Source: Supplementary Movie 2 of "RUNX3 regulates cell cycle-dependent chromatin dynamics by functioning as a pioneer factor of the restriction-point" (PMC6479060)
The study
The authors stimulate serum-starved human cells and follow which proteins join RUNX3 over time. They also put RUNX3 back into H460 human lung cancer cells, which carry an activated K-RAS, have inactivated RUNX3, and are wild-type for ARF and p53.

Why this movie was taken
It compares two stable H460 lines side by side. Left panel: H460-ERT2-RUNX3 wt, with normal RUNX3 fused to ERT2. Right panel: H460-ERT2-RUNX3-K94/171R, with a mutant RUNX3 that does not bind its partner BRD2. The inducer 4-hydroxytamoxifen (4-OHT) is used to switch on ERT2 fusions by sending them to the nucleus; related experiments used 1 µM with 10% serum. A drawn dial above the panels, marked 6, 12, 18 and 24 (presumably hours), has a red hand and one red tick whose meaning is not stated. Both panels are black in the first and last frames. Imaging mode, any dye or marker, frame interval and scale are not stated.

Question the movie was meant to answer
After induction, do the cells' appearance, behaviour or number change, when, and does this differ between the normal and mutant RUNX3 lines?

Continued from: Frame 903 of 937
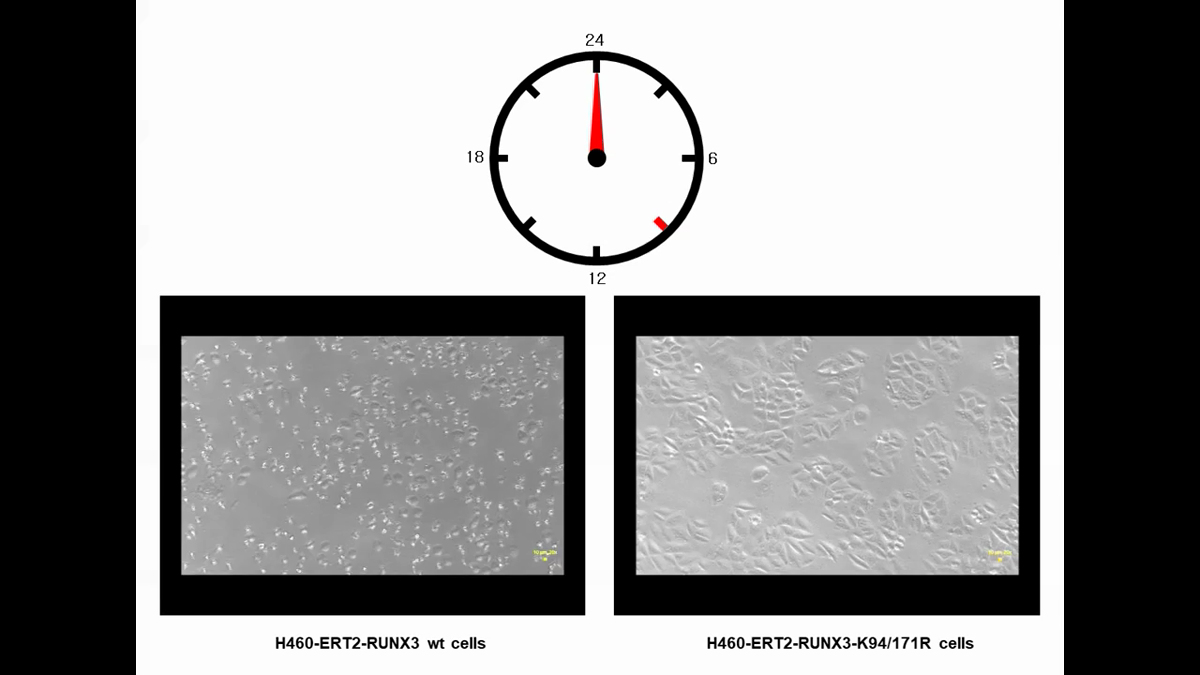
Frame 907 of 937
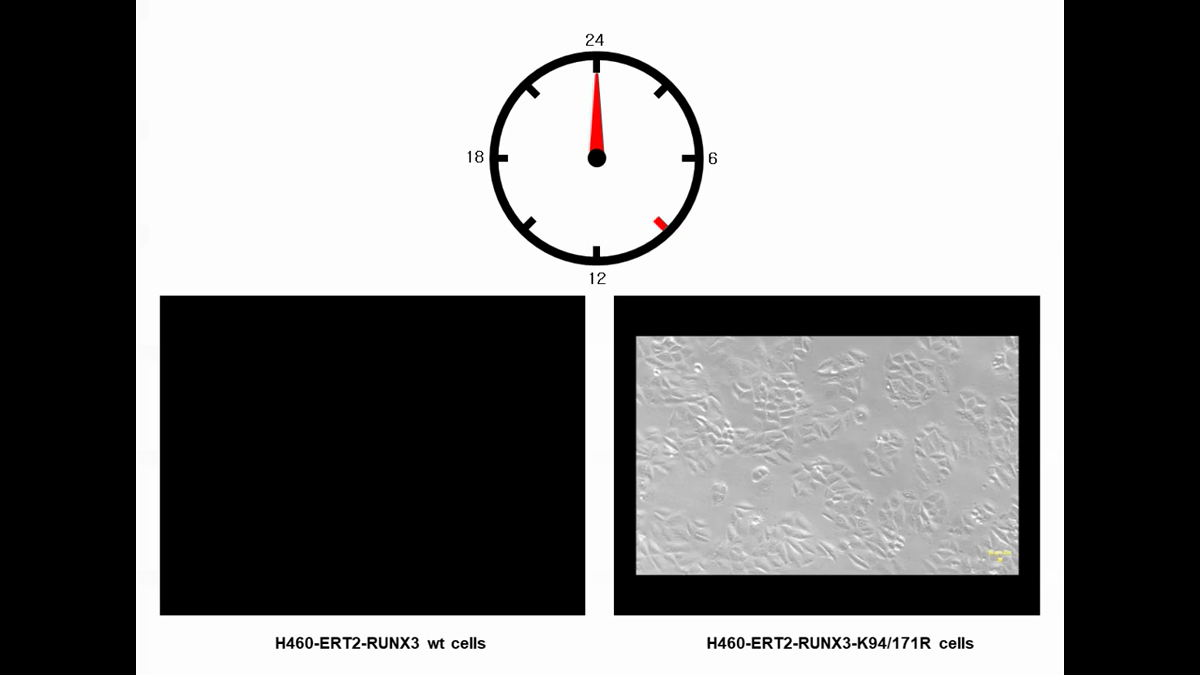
The wild-type RUNX3 culture is no longer shown: its panel goes black within a few frames, far too fast and too complete to be cell loss. That clip also appeared slightly before the mutant one, so it has probably just run out first. Its last view is therefore the endpoint: mostly compact, shrunken bodies and dim, rounded cells separated by bare surface, with only an occasional cell still elongated and spread. That fits widespread death, probably apoptosis, but leaves open whether the dim cells are arrested, dying or dead.

The K94/171R islands remain broad and cohesive over these few minutes, and the two upper spheres are still round. The lone cell that had just rounded near the central island now shows a bright line across its middle, perhaps the first sign of a cleavage plane, though it has not yet separated. Such a short interval adds no new test of BRD2 dependence, but it shows the mutant culture still attached at the end of the comparison.

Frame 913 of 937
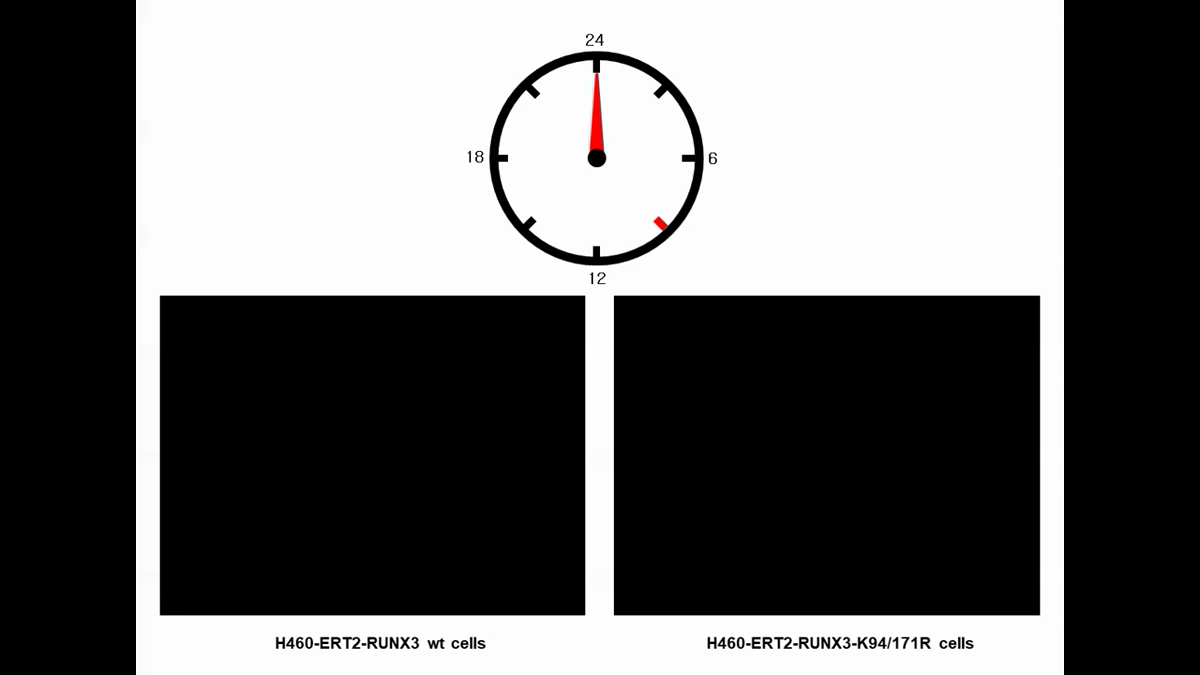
The K94/171R cells complete one last division before their clip ends. The lone cell near the central island, flat less than an hour earlier, pinches into two adjoining daughters in the final views, about half an hour after it rounded up. This is cytokinesis in a cell carrying mutant RUNX3 at the very end of the recording. The panel then goes black as the wild-type one did, so no cells were lost. In the last view, broad, cohesive islands of spread cells still hold together; the two upper spheres are still round, and a spiky, lobed cell lower down looks more like blebbing than division, so their fates stay open.

Taken together, the wild-type culture began losing cells on a wide scale at roughly 8 to 11 hours and did not recover, while mutant cells kept rounding up, dividing and respreading to the end, about a day. This fits RUNX3 needing BRD2 to turn a K-RAS-driven cell toward death, probably through ARF and p53. The movie shows shape and attachment only, so the pathway, apoptosis itself and any G1 block at the restriction point remain inferences, and the unequal starting densities remain a caveat.

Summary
H460 cells carry activated K-RAS but lack RUNX3, so they keep dividing although ARF and p53 are intact. 4-OHT should release each ERT2-RUNX3 fusion into the nucleus, where wild-type RUNX3, but not K94/171R, can bind BRD2. From about 1 to 8 hours on the dial, both lines stay mostly attached. The wild-type cells pass through a wave of division near 2 to 3 hours that dies down by about 7, with scattered probable deaths; mutant rounding continues at a level rate. From roughly 8 to 11.5 hours, and most steeply after 9, wild-type cells shrink in growing numbers into compact, bright bodies that mostly do not recover. By 16 hours their islands have broken into scattered cells, and after 19 hours little changes. Mutant cells keep dividing and respreading to the end, although a few stay round for hours and at least one probably dies. One mutant cell stayed round for about nine hours before respreading. The delay fits a response that needs transcription, with apoptosis as the likeliest end: related work reports that RUNX3 put back into H460 activates ARF, stabilises p53 and induces apoptosis, while a mutant unable to form the RUNX3 activating complex fails to activate ARF (PMC10000377). The movie shows shape and attachment only, so nuclear entry, BRD2 binding, pathway and caspase activity are all inferred.

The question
The movie answers partly. Appearance and behaviour clearly change and clearly differ: the lines look comparably healthy at frame 131 (3.2 hours), wild-type cells are shrinking widely by frame 415 (11.5 hours), and by frame 809 (22.7 hours) wild-type cells are mostly compact or dim and rounded while mutant islands remain broad. The cell-covered part of the wild-type field falls from about three-quarters to about half, starting near 8 to 9 hours, while the mutant's rises from about 53 to 60 per cent; cell number itself was not counted. The movie does not prove apoptosis, G1 arrest or BRD2 as the cause: it has no marker, no uninduced control and one field per line, the wild-type culture started denser, and the start of induction is assumed. The dial stops at 24 while images continue, so times are approximate.

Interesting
First, wild-type cells die over several hours, not together. Cell-cycle position at induction may set when each commits, or p53 levels may vary between cells. The stagger is clear; its cause is a guess. FUCCI and p53 reporters with single-cell tracking, after induction in synchronised cells, would test this.

Second, neighbouring mutant cells often round up together (near 9, 14 and 20 hours). They may be relatives inheriting similar cycle timing, or may share local signals, and paired daughters of one division add to the impression. I am moderately sure of the clustering. Lineage tracking, compared with mixed islands of differently labelled cells, would separate these.

Third, many late wild-type cells are dim, rounded and nearly motionless without becoming bright, compact bodies. They could be arrested, slowly dying or already dead; I am unsure which. Caspase-3/7 and membrane-integrity dyes, EdU, and 4-OHT washout would tell, with uninduced wild-type cells at matched density as control.

